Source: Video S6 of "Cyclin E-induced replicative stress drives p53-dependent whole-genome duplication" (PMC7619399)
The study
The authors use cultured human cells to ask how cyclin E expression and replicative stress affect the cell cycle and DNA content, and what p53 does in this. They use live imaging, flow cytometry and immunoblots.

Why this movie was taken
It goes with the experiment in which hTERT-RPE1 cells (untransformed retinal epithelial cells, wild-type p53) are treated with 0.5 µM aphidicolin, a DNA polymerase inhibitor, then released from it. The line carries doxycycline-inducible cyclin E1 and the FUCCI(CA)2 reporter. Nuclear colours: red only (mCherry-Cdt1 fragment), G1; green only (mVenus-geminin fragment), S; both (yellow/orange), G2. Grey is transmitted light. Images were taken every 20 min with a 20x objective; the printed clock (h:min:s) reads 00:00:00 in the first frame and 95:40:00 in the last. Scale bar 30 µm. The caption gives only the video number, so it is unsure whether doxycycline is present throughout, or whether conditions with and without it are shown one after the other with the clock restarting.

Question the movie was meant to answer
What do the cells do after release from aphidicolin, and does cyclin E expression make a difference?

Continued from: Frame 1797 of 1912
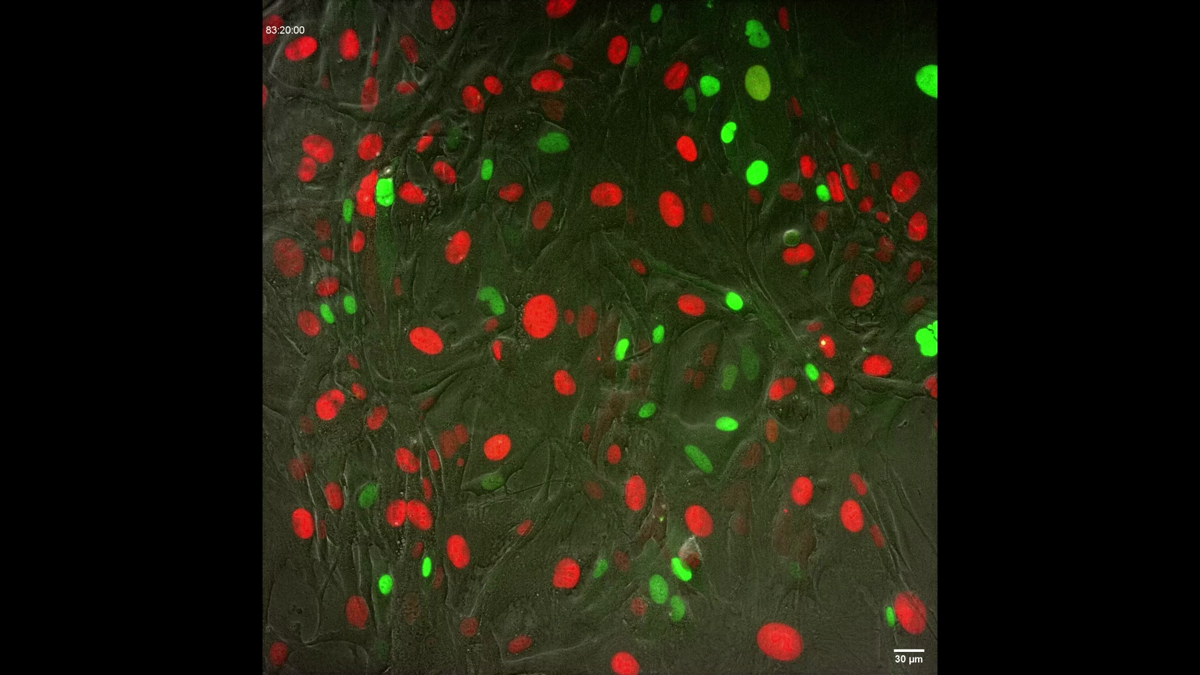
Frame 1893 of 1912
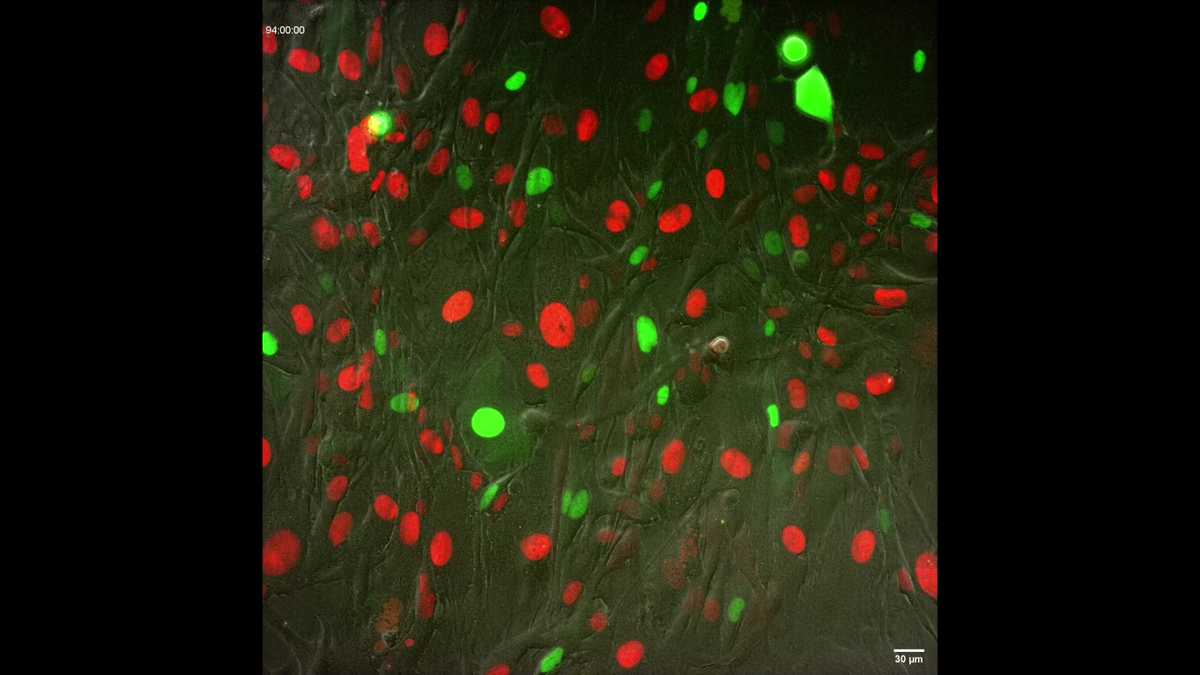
With doxycycline, RPE1 cells still enter S phase and mitosis at 94 h, with about 30 geminin-positive cells where the control had one or two. The field now holds about twice its starting number of nuclei, whereas the control stayed near a hundred. One large G1 nucleus becomes double-positive at 85 h and geminin-only by about 88 h, fitting cyclin E1-CDK2 activity.

The large nucleus that was double-positive at 83 h completes S/G2 and reaches mitosis: by 94 h geminin fills its contracting cell. A lobed-nucleus neighbour rounds by 92 h and remains filled. Another cell clears most geminin as a touching rounded pair at 90 h 20 min, supporting division.

A multilobed nucleus instead goes from bright geminin at 88 h 40 min to dim double-positivity, then only a trace of Cdt1, without visible rounding, probably another skip. One round geminin-positive cell collapses to a refractile remnant, suggesting death. The cell beside the multi-piece nucleus stays round for about 7 h, arrested or dying.

Induced cyclin E1 thus appears to sustain cycling but not safe exit, though density differs and p53 is unmeasured.

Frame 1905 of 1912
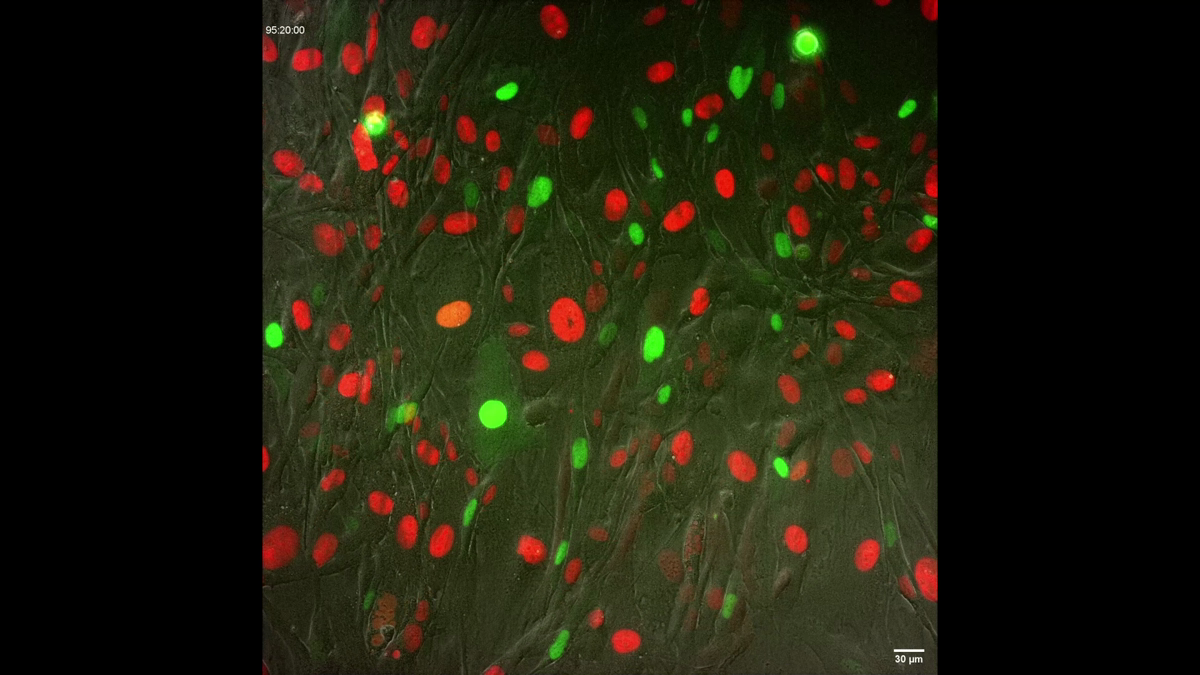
With doxycycline, RPE1 cells are still passing both main transitions as the movie closes, with about 30 geminin-positive cells. The large contracting cell completes its rounding by 94 h 40 min and loses its geminin by 95 h 20 min, leaving only faint, irregular Cdt1 signal nearby. Such abrupt clearance after rounding fits APC/C activation at mitotic exit, but without clear daughters, division and slippage both remain possible. Its smaller round neighbour still holds geminin after more than 3 h, consistent with checkpoint delay or impending death.

A large G1 nucleus steadily gains geminin while keeping Cdt1, becoming double-positive within 80 min. Cdh1 is probably being silenced before S phase, as induced cyclin E1-CDK2 would promote. The brightest large nucleus becomes rounder and more compact within a faintly geminin-labelled cell, perhaps approaching mitosis, but its boundary holds.

Two touching geminin-positive nuclei move apart, showing they belong to separate cells. These last cells support sustained cycling under cyclin E1, with faithful division still unproven.

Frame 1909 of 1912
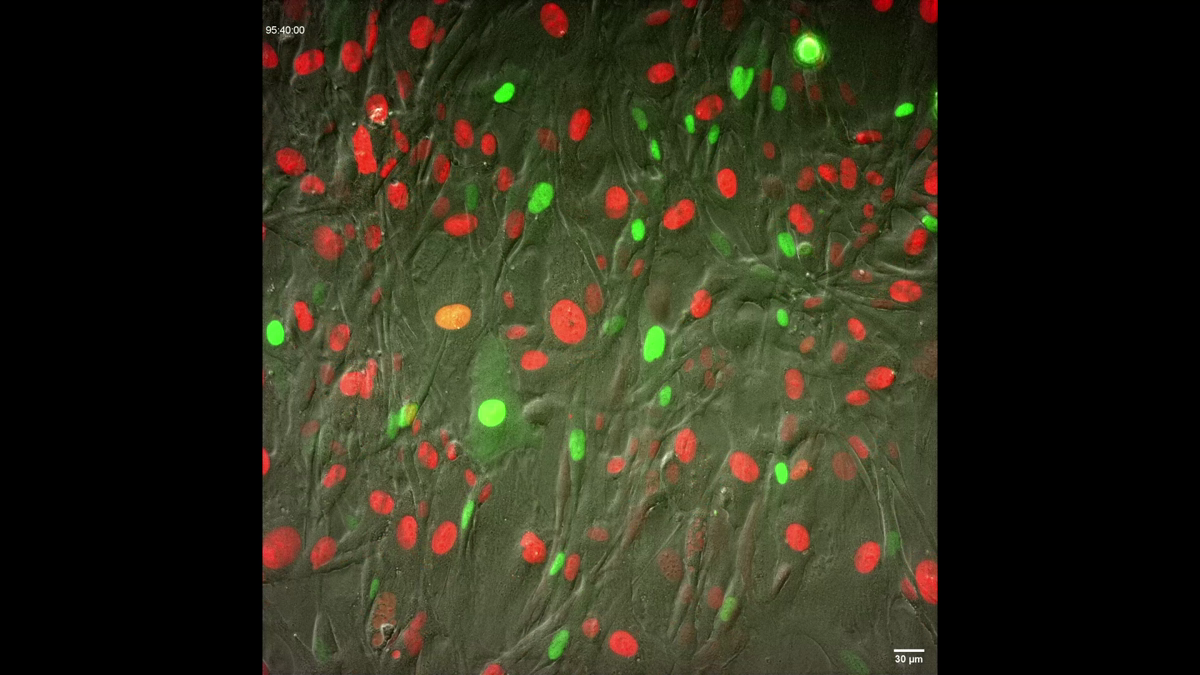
The doxycycline-treated cells end the movie still entering S phase, while one round, geminin-filled cell probably dies. Within 20 min that cell loses all its geminin, and only granular, refractile material remains over a neighbour's Cdt1-positive nucleus, with no rounded pair. Rupture would release geminin this abruptly. APC/C activation could also clear it, but would not by itself leave such remnants; detachment is possible too.

The large double-positive nucleus gains more geminin while keeping Cdt1, continuing its G1/S switch as Cdh1 is silenced and before CRL4-Cdt2 removes Cdt1. The brightest nucleus stays compact and bounded, so mitosis has not visibly begun, and the other round cell still holds geminin.

About 30 geminin-positive cells remain, whereas the uninduced control had only one or two. Induced cyclin E1 therefore appears to keep released cells cycling, probably by overriding p53-p21, yet they still end in division, skipping or death. Starting density differed, and neither p53 nor DNA content is visible.

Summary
RPE1 cells released from aphidicolin choose between CDK2-driven S-phase entry and a G1-like state with APC/C-Cdh1 active, which p53-p21 probably maintains. In the first half, titled without doxycycline, nearly all of about 100 nuclei carry only the Cdt1 fragment at 0 h. The few cells then in S/G2 mostly divide by 8 h. About 17 nuclei carry geminin alone at 25 h; most of these cells divide by 40 h, some of the largest skip mitosis (41, 52 and 72 h), and two hold geminin at 50 h 40 min. The number of nuclei stays near 100.

With doxycycline, cells also start mostly G1-like, with six or seven geminin-positive nuclei among 70-75. About 20 carry geminin alone by 17 h and more than 40 at 44 h; about 30 still do at 95 h 40 min, and the number of nuclei doubles. Many cells divide, some daughters regaining geminin about 4 h after division. Other large nuclei skip mitosis (26, 34, 58 and 73 h), and some rounded cells stay arrested for hours before slipping or dying. Large, lobed and fragmented nuclei persist, suggesting that cycling continues without protecting genome integrity.

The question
The movie answers in large part. After release, control cells divide or skip after a brief re-entry wave and settle in a G1-like state (frames 93, 321, 549, 953). Doxycycline-treated cells start similarly (frame 1049) but keep entering S phase and mitosis to the end (frames 1201, 1301, 1365, 1441, 1909), so induced cyclin E1 appears to sustain cycling. It does not guarantee division: cells also skip mitosis (frames 1365, 1585, 1717), slip out of it (frame 1549) or probably die (frames 1717, 1909). Both division and skipping occur in the control (frames 321, 549, 777), so neither requires induction; what differs most is continued S-phase entry.

Title cards name the two conditions, but not when doxycycline was added. One field per condition, different density, and unseen cyclin E1, p53, p21 and DNA content limit the conclusion.

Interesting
1. In several skipping nuclei, Cdt1 fragment remains or returns while geminin fades over about 1-2 h, giving a second double-positive state. APC/C-Cdh1 may switch on in G2 and return cells to G1 with doubled DNA. With doxycycline, one such nucleus gains geminin again within about 2 h of losing it (frames 1549, 1585), as if repeating S phase. I am confident of the sequence, less so of the ploidy. Live DNA staining, a CDK2 sensor and p21 or Cdh1 depletion would test it.

2. Lobed nuclei, some with satellite bodies, gain geminin. One giant cell leaves a 7 h mitosis as a cluster of small nuclear pieces, which then keeps strong Cdt1 for many hours. Abnormal nuclear form may not impose a firm G1 block, whereas slippage into many pieces might. Entry is moderately certain; replication is unproven. EdU labelling with lamin and p53 or p21 staining after tracking would test it.

3. Some large cells stay rounded for 7-25 h, and two rounded clusters show three bodies. Extra chromosomes or centrosomes may prolong the checkpoint and cause multipolar division. The delay and three-bodied form are clear, the cause tentative. Imaging centrosomes, tubulin and chromosomes, with an MPS1 inhibitor, would test it.

